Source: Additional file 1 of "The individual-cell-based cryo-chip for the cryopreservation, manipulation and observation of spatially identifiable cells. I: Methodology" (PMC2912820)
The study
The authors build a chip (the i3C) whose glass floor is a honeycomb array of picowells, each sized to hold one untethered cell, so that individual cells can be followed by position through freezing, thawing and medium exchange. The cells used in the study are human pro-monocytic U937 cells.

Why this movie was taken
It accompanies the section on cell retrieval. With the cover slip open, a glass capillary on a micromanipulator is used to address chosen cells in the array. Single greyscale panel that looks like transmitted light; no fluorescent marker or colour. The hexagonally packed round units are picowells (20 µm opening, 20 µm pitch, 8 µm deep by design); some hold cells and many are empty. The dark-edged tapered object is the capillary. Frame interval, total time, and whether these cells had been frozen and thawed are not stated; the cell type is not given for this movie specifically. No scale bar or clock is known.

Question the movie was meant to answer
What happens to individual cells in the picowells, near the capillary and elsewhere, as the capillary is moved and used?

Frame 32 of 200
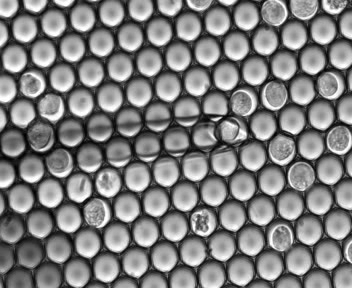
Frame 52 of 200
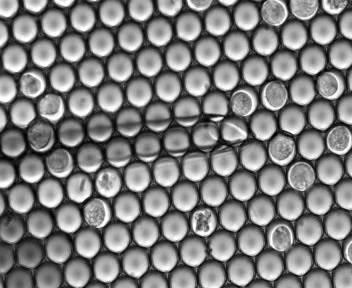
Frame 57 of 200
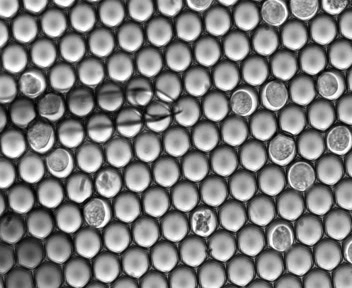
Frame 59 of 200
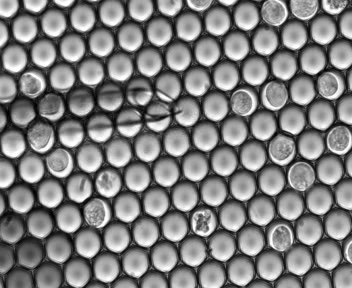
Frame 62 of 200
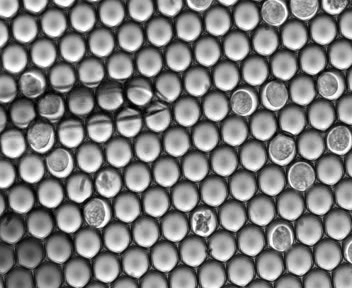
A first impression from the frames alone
A remote irregular body folds and unfolds reversibly while closer intact cells stay still. Seen: the clump folds during both slow retrievals and relaxes partly or largely between and after them. Intact seated cells nearer the first retrieval site, on the same side of the shaft, show no visible shift. Inference: distance alone does not set the response. The clump may project above the well rim into faster fluid, be softer or be held at one point so that lobes swing. An active contraction triggered by flow is less likely but not excluded. The repeatable recovery suggests elastic or hinged material, not loose debris.

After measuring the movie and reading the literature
Suction nearby folds one distant irregular cell body
In both of two slow suction retrievals, one irregular cell body several wells from the glass tube folded about a fixed foot and partly or mostly reopened, while whole cells at similar or shorter distances on the same side moved about ten times less or not measurably.

Not tested first: no flow tracer, pressure record, clock, viability dye or focus series exists, and there is one such body in one movie. Flow as cause, softness, anchoring and cell death are therefore inferences.

The movie shows a capillary removing three cells from a picowell array. Some three to four wells from the mouth sits a lobed, dark, irregular body resembling a dying or dead cell. The first reader said it folds during both slow retrievals and reopens while closer whole cells stay still.

The fold is real, in 2 of 2 slow retrievals. The body was steady for 15 frames, began to change at frames 16-19 and was fully folded by 32-36. The capillary was already in place, and neighbours A and B shifted in the same frames, so suction, not capillary travel, is the likely trigger. At frame 39, as the first target enters the capillary, the body opens by about a third in one frame, then relaxes over some 24 frames to about 80% recovery. In the second retrieval it folds again by nearly the same pattern (correlation 0.86), holds even after the target has gone, and begins to open when the capillary leaves; the movie ends before recovery is complete. Capillary travel in between, and one quick, more distant retrieval, left it unchanged.

It swings about one foot: the lower-left foot moves 0.2 pixel, the upper-right lobe about four, and rigid rotation does not fully explain it. The lobe does not swing straight towards the mouth, which simple drag would not predict.

The contrast with whole cells needs narrowing. In the first retrieval, 4 of 9 seated cells (D, F, G, H) moved no more than empty wells, but 5 of 9 (A, B, C, E, I) moved more than any of 14 empty wells. Of the two closer cells on the same side, D was still and C moved 0.4 pixel. E, at equal distance on the other side, moved 0.4 pixel too. I lies near the shaft and may be an optical shift. In the second retrieval C and E moved only 0.2 pixel and late; a regression missed it. Distance alone indeed does not set the response, but 'closer cells stay still' holds for only one of two.

Passive bending of a soft, partly anchored body is the best account. Active contraction is unlikely but untested.

All eight figures and the retrieval text of the source paper lack this result. The nearest paper opened (PMC4208850) excludes cells with close neighbours from suction tests. What remains new is one repeatable example of known physics.

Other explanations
1. Snug fit rather than softness explains the still cells (about 50% as main reason for the contrast; compatible with the main explanation). For: roomy A and B move. Against: G has visible space yet is still at 112 px. Seating not measured.
2. Active contraction or blebbing set off by flow or medium change (about 6%). For: slow ramp, slow incomplete recovery, fold direction not towards the mouth. Against: synchrony with neighbours, one-frame step back at f39, same fold twice. No inhibitor test.
3. Chemical or osmotic effect of capillary contents (about 4%). Against: fast reversal; not excluded.
4. Spontaneous motility or tumbling (about 2%). Against: index flat at f1-15 (apart from 0.05 at f1) and 0.24 +/- 0.03 at f76-128.
5. Contact coupling, stage, focus or shading artefact (about 3%). Against: 14 empty wells move 0.05 px median, 0.20 px maximum; capillary travel at f76-122 does not fold the clump. For: em253 y-shift 0.18 px and cell I near the shaft show that small shifts near the capillary can be optical.
6. Repeated frames: four exact duplicates make changes stepwise but cannot create a fold.

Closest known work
Nearest: PMC4208850 (passages opened): suction by micropipette on surface cells with flow simulation; cells with close neighbours were excluded to avoid double pick-up. Left as new: reversible folding of one non-target body about three to four wells away.
PMC2987892 (passages opened): companion paper, same chip and cells; reports early and late apoptotic U937 cells and mentions retrieval; no suction response in the passages read.
PMC2958835 (passages opened): robotic aspiration of single cells; no remote deformation in the passages read.
PMC4395349 (passages opened): blebs inflate and retract on cryoprotectant addition, apoptotic blebs retract incompletely; here existing lobes swing instead.
PMC9544383 (abstract only): biofilm deformation and recovery in flow; same physics, other material.
Deformation of soft cells in flow is established knowledge. Search was limited to open titles and abstracts.

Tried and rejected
First tracking script failed on a library argument; replaced by rotation-plus-shift fit. That fit is unreliable for A and B after about f29, so no rotation values are given for them. Principal components of control wells mostly show slow drift. The empty patch at (214,203) echoed the clump next to it and was dropped. Per-cell regression on the fold index gave slopes of 0.13-0.43 in several empty wells too, so it is not used as evidence; its slope of 1.0 for the clump is built in. Regression of subpixel shifts found no event-2 response for C or E (R2 0.18 or less), whereas averaging f170-192 did (0.23 and 0.24 px), because their motion came late; their event-2 response is weaker evidence than event 1. J, K, L, M, N and O are crossed or approached by the capillary or cut by the edge and were not counted.

